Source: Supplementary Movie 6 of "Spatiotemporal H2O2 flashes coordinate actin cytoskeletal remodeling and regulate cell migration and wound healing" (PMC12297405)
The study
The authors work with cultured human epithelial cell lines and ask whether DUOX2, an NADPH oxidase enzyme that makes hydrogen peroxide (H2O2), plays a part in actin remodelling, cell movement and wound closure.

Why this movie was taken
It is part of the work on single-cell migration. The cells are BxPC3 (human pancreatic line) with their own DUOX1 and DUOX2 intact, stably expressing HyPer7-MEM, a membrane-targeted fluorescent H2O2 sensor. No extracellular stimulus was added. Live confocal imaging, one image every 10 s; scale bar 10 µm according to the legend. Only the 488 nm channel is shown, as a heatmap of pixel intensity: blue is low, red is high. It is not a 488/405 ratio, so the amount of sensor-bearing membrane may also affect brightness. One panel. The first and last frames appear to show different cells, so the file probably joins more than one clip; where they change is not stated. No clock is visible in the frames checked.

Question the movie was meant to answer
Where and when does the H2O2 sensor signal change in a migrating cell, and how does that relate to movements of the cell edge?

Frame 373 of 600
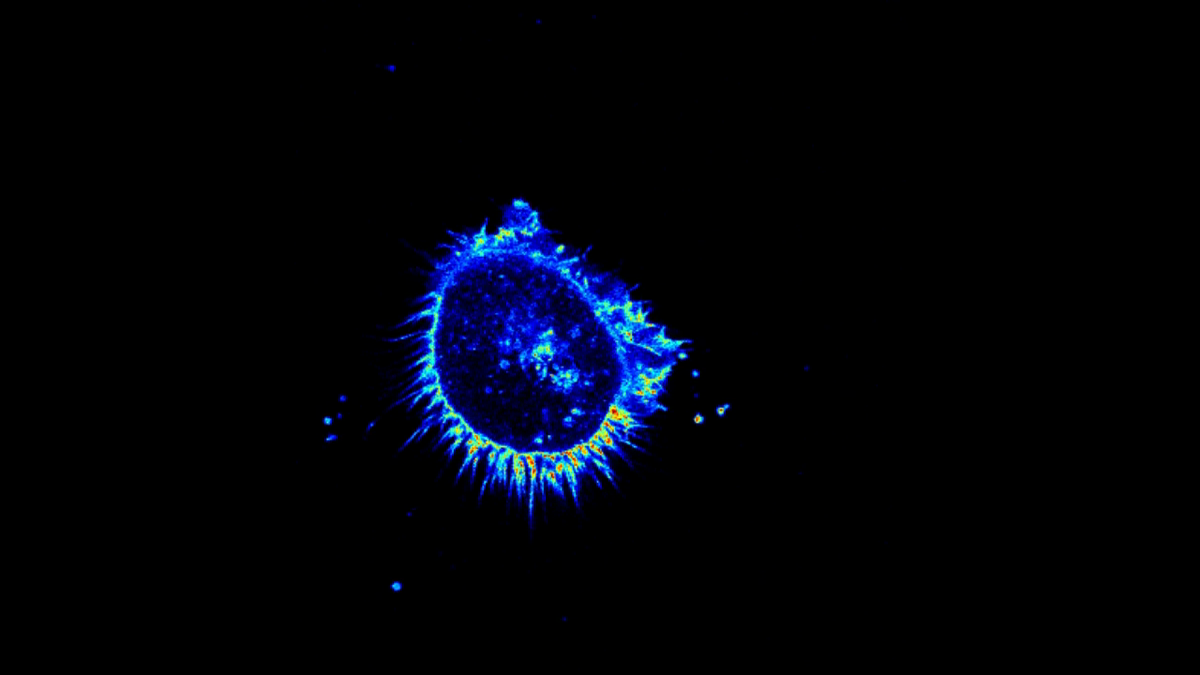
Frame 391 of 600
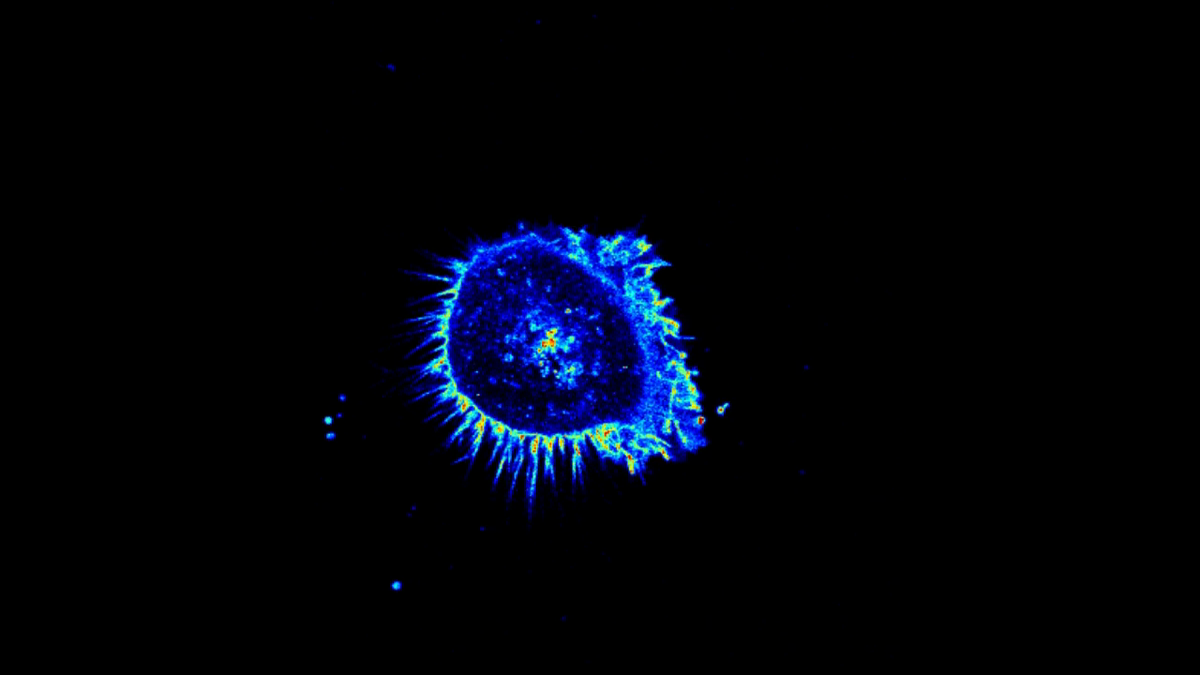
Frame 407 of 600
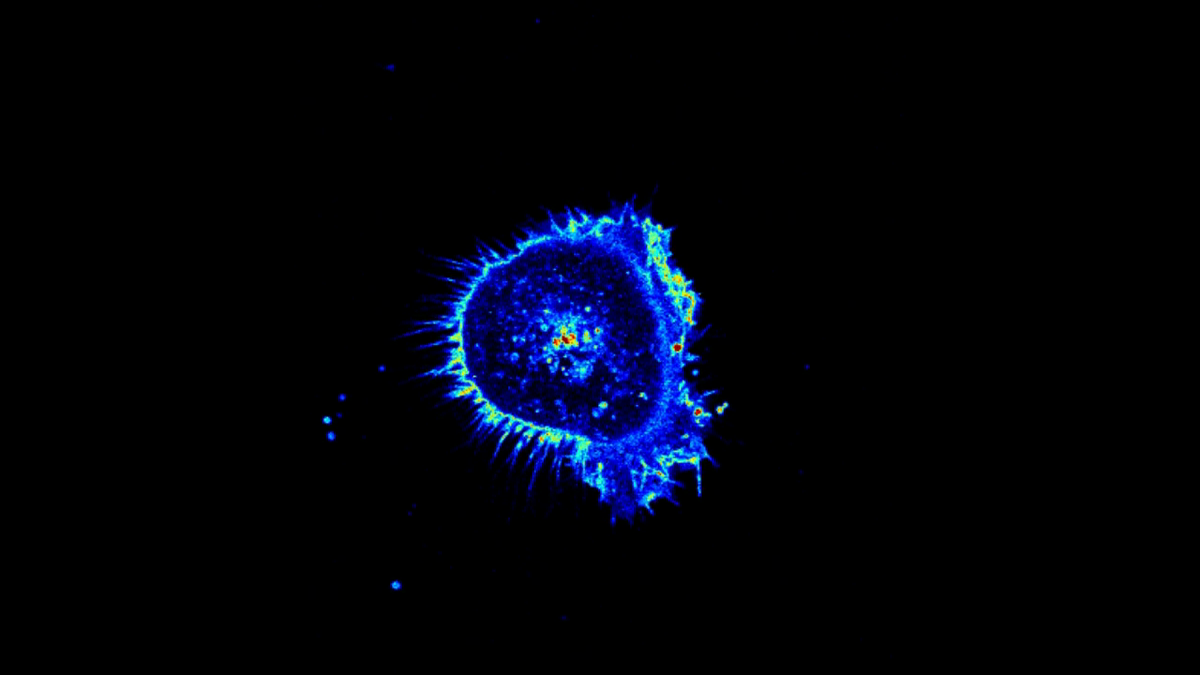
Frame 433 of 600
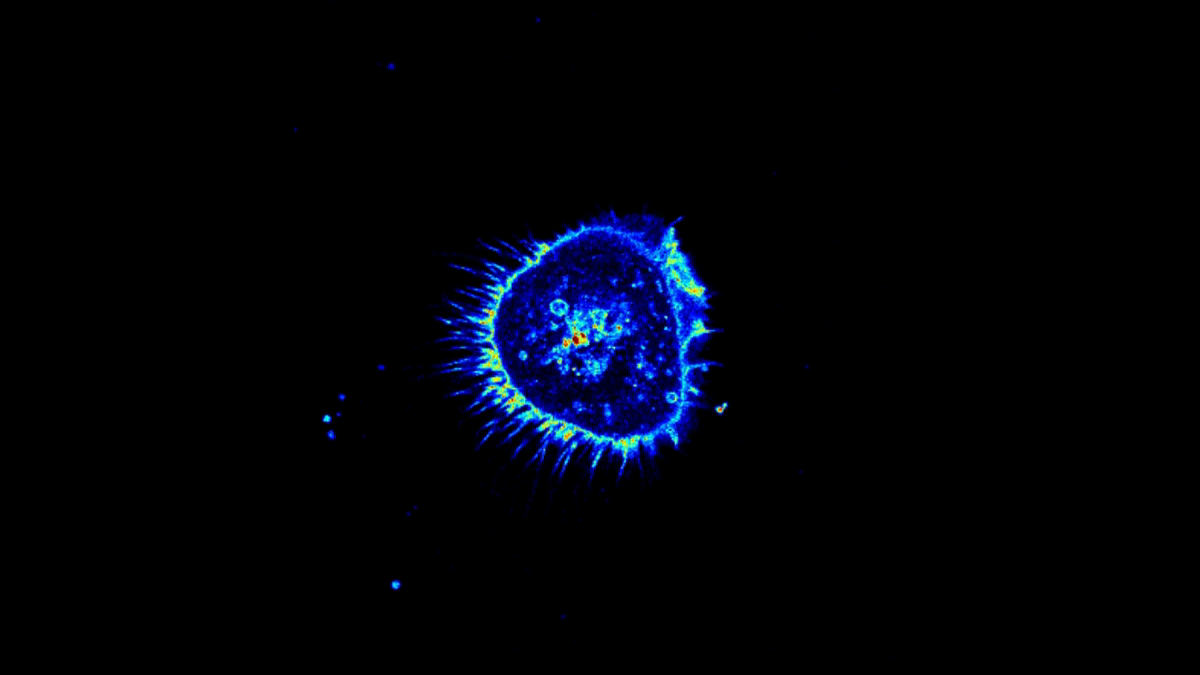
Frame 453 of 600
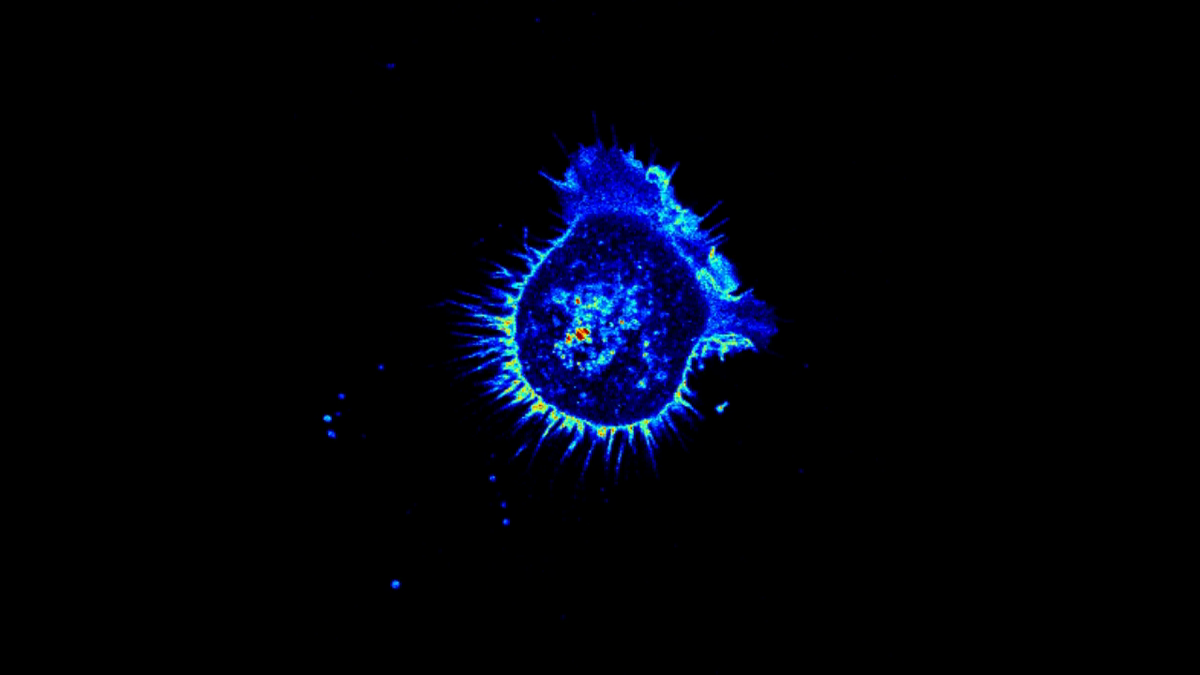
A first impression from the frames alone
Touched bodies brighten before they are lost, as if the cell makes an oxidising contact. Seen: two pre-existing bodies, less bright at 358-375, become intense when the lamella contacts them at 391-409; both are missing from their former sites by 426. A nearby doublet does not show the same brightening and remains. Established: professional phagocytes use an NADPH oxidase at engulfment sites, but these are epithelial cells and DUOX2 is a different enzyme. Inference: contact-triggered DUOX2 activity could oxidise sensor at a cup or act on the cargo. Extra membrane wrapped around each body is an equally plausible explanation, and uptake is not shown.

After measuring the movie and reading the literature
Crawling cell drags off bright specks it touches
In one crawling cell, two glowing specks flared when the cell's edge covered them and were pulled along before being lost from view, but two other specks that were touched also flared and faded back, so piled-up fluorescent membrane explains the flare at least as well as a burst of hydrogen peroxide, which this movie cannot test.

No ratio channel, inert membrane label, DUOX2-null cell or depth series exists for this movie, so neither the cause of the brightening nor entry of the bodies into the cell can be tested. What follows is one cell in one movie.

The event the first reader saw is there. As the lamella reaches two stationary bodies, both brighten to the top of the display. Body A's net signal rises two to three fold for frames 399-407; body B's rises up to 2.6 fold at 397, then falls towards its earlier level while its peak remains clipped. Both are pulled along with the retracting edge and lost at frames 411-412 and 421-423. The nearby doublet shows no such rise then and remains, although it brightens modestly at 433-441, before and during a visible filopodium contact. Capture is likelier than washing away, but a later ring vacuole looks empty and could not be linked to B.

The oxidising-contact reading is not supported. All four bodies measured under the lamella brightened, and only two were lost in that episode. The small body A2 rose nearly fourfold and fell back to about 0.9 of its earlier level. Body L3 rose almost fivefold, twice, and fell back to 1.0-1.3. B survived an earlier pass. The bodies had bleached strongly while the cell had not, so covering them with cell membrane must raise the 488 nm signal.

Some measurements go the other way. The largest gains of A and B exceed the brightest compact spots found elsewhere in the cell, and those spots were a selected few per cent of all maxima, some of them inside the cell. A2 and L3 gained less in absolute terms, and L3 kept a small excess for some frames. A2's original site was almost dark after the cell covered it again, so it may have been lost later. A local peroxide contribution is therefore not excluded; I put it at about one in seven or less.

The paper does not report the event. Its figure of this movie shows the other cell, and its text treats debris only at wound edges. Its own panels show 405 nm signal at the bright sites and a protrusion ratio change of a few per cent. The nearest published case, opened here, shows migrating cells touching and engulfing exosome deposits within minutes; substrate particles and migrasomes are also taken up by cells. Left as new is only the 488 nm flare during capture of two bodies, most simply explained by added membrane.

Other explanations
1. Local DUOX2 H2O2 at the contact or cup (about 15% as a real contributor). For: gains of A and B larger than any sampled spot; small lasting rise of L3; the paper reports a ratio rise at protrusions (Supp Fig 2e). Against: return to about baseline in A2 and nearly so in L3; that ratio rise is only a few per cent of the mean, while the 488 change here is 2-5 fold; 405 is visible at the same sites in Supp Fig 2d. Untested here.
2. Body lifted into better focus (about 10% as main cause). For: A and B are displaced; L3 and A2 could be moved in z. Against: A2 and L3 return to the same place and level. No z data.
3. Body detached or moved out of the plane instead of taken up (about 35% for the loss). For: no body followed into a vesicle; the ring vacuole at 432 looks empty. Against: both moved with the edge first, and the doublet stayed.
4. Global gain, drift or splice artefact: rejected; doublet C and the cell mean do not rise with A and B.

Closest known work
Nearest: PMC7190671 (opened): migrating HT1080 cells touch exosome deposits with filopodia, move to them and engulf them, median 6 min from contact, sometimes macropinocytosis-like. Same: cell edge contacts and takes membrane deposits within minutes. Differs: uptake proved with a pH-sensitive reporter; no H2O2 sensor. Left as new: only that two bodies in one BxPC3 cell brighten in a 488 nm HyPer7-MEM image while being captured, cause unknown.
PMC5691206 (opened): leading cells clear microparticles from the substrate by phagocytosis; beads, cell sheets, no redox sensor.
PMC11473597 (opened): detached migrasomes are engulfed by other cells or stay attached; the bodies here carry no migrasome marker.
PMC11390485 and PMC3660327 (openings only): epithelial non-professional phagocytes; NADPH oxidase reporter.
No report of DUOX2-driven sensor oxidation at an epithelial engulfment contact came up; the search is limited to openly licensed titles and abstracts.

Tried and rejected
Global gain change. Simple washing away with no pull by the cell. Contact always leads to loss: B survived frames 228-248, and A2 and L3 survived their measured contacts, though A2's fate after 420 is unknown; the B pass is a weak test of brightness because its peak was clipped. Brightening limited to lost bodies: A2 and L3 brighten 3-5 fold. Ring vacuole as engulfed B: the path is broken between 423 and 432 and its lumen shows no bright body. Claim in my first draft that B stays bright throughout: narrowed, its net signal is back near or below baseline by 419. Claim that ordinary folds fully match the gain: narrowed, the comparison spots were the brightest few per cent and two peak gains exceed them. Repeat in Movies 3, 4, 5, 8: not seen in sampled frames.

